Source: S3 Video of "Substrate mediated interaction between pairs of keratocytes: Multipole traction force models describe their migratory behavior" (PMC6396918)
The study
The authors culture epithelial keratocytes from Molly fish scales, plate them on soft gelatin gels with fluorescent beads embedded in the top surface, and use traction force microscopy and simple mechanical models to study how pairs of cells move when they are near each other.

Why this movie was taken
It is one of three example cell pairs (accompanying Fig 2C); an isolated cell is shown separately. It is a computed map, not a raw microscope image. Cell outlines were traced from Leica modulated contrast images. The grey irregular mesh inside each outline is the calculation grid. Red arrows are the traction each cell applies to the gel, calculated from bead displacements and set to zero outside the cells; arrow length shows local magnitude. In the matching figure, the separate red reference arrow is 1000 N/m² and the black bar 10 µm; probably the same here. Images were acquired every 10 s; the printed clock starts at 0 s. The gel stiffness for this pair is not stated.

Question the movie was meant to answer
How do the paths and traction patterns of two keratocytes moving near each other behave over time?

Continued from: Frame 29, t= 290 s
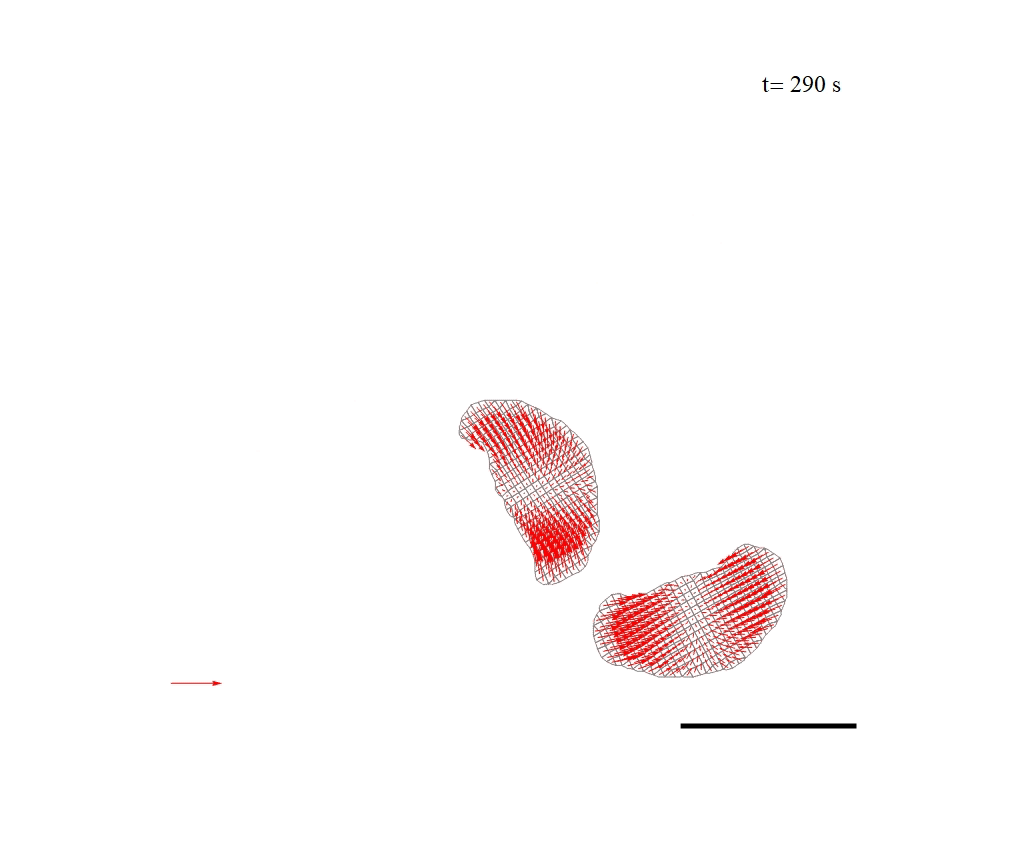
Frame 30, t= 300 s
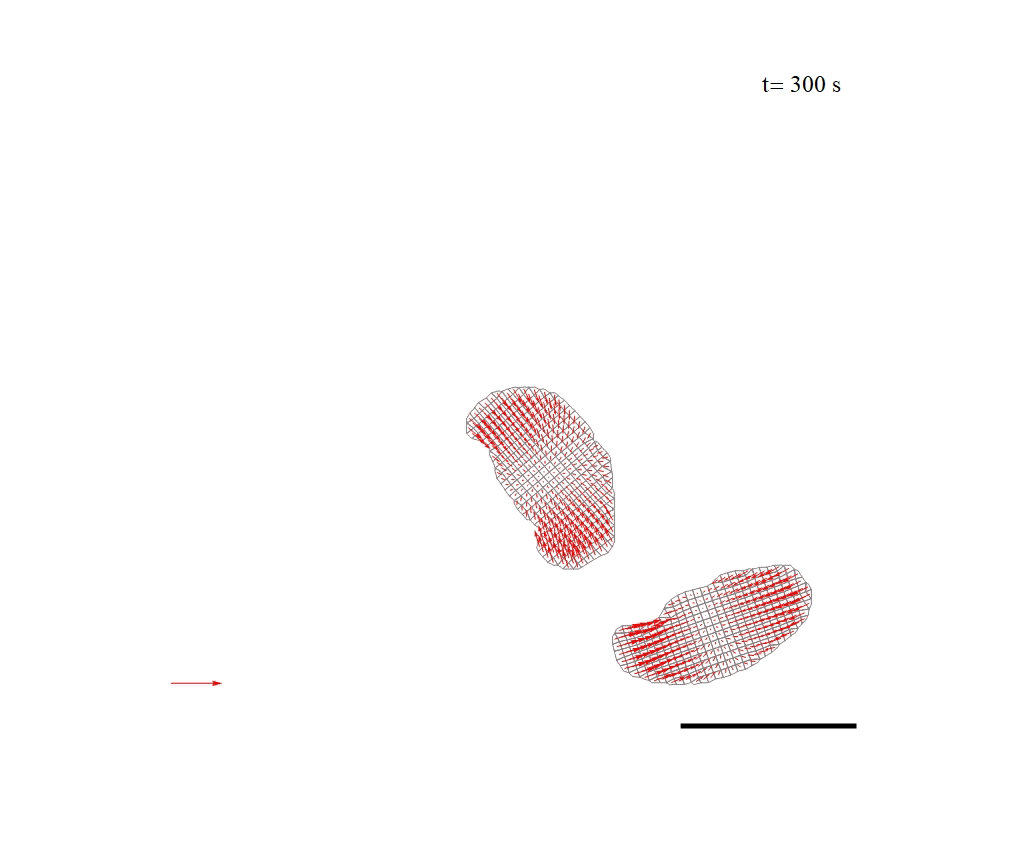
The two cells keep separating, and the gap roughly doubles to nearly 4 µm. The compact cell's near rear corner comes forward almost 2 µm in this single step, against about 1 µm at the middle of its rear, leaving the middle as a bump. Probably the corner's adhesions gave way under flank tension while the cell body lagged. Its far wing also advances outward, so the cell shifts partly along its own long axis, away from its neighbour.

The elongated cell moves both wings and its front forward by about 1 µm while its mid-rear hardly moves, making it deeper front to back. Its near wing rounds and broadens, and its axis turns slightly further in the same direction, so the turn outlasts contact.

Traction drops sharply in both, with arrows covering about half the area they did 10 s earlier. Grid spacing barely changes, so crowding does not explain the fall; relaxed contraction in both cells, or one calculation effect across the whole map, could. Inward flank pulling persists, consistent with each cell driving its own departure, without excluding weak coupling through the gel.

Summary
Each keratocyte crawls by extending a broad front while its flanks pull inward against each other, and the rear frees itself in patches. In other keratocytes, actin growth drives the front, and actomyosin bundles joining left and right adhesions pull nearly across the direction of travel (PMC6050267). Here both cells approach from 0 to 140 s on paths that converge overall, with rear corners repeatedly holding and then jumping forward. From 150 to 170 s, before any traced contact, the elongated cell's near wing stalls, its traction rises, its far end draws in and it begins to swing. The outlines meet by 190 s. Neither cell recoils; they slide past each other and separate by 260 s. By 300 s they are nearly 4 µm apart with fronts facing apart. The elongated cell's long axis has turned roughly 75–80° and the compact cell's front and path about 25°. The compact cell ends about 20 µm from its start, an average near 4 µm/min if the bar is 10 µm. That scale makes these cells only 10–13 µm wide, against about 35 µm for the study's isolated cell if its bar is also 10 µm, so distances and speeds here may be too small.

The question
The paths converge, the cells touch briefly and then part, while each keeps its own two-flank traction pattern. The movie answers the descriptive question clearly for this pair: 0 and 80 s show approach, 170 s the close approach and start of the swing, 190–250 s contact and sliding, and 260–300 s separation. It answers the question of interaction only partly. The strongest turning coincides with close approach and contact. The study's isolated cell holds its long axis within about 10° for 300 s, whereas cells in its two other pairs turn by about 80° or more. That suggests influence, but isolated keratocytes can also start to turn (PMC5705165), and one larger single cell is not a matched control. Traction outside the cells was set to zero. The two cells' traction often rises and falls in the same 10 s step, even when about 10 µm apart, and the other pairs do the same; a calculation effect across each map is as likely as coupling, so brief changes should be read cautiously.

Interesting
1. The elongated cell begins swinging at a gap of 1–1.5 µm, and its traction stays high from 150 to 280 s, then falls after release; the compact cell shows no comparable lasting rise. It could sense gel strain, touch through an untraced thin lamellipodium, or change spontaneously. Confidence is high in the timing, moderate in the rise, low in the cause. Membrane labelling and gels of different stiffness would help, as would comparison with turns by isolated cells.

2. The elongated cell turns far more than its partner and keeps turning after release. The cell meeting the other with its front may be redirected most, with its reorganised actin and adhesions sustaining the turn. Confidence is high in the asymmetry, low in the explanation. Many pairs could be sorted by contact geometry, with actin flow imaged through separation.

3. Rear corners often hold under inward load, then jump 2–3 µm, sometimes before a heading change. Uneven adhesion release may therefore steer cells. Confidence is high in the jumps, moderate to low in steering. Labelled vinculin could be tracked with traction, with mild myosin inhibition or local adhesion release on one side.

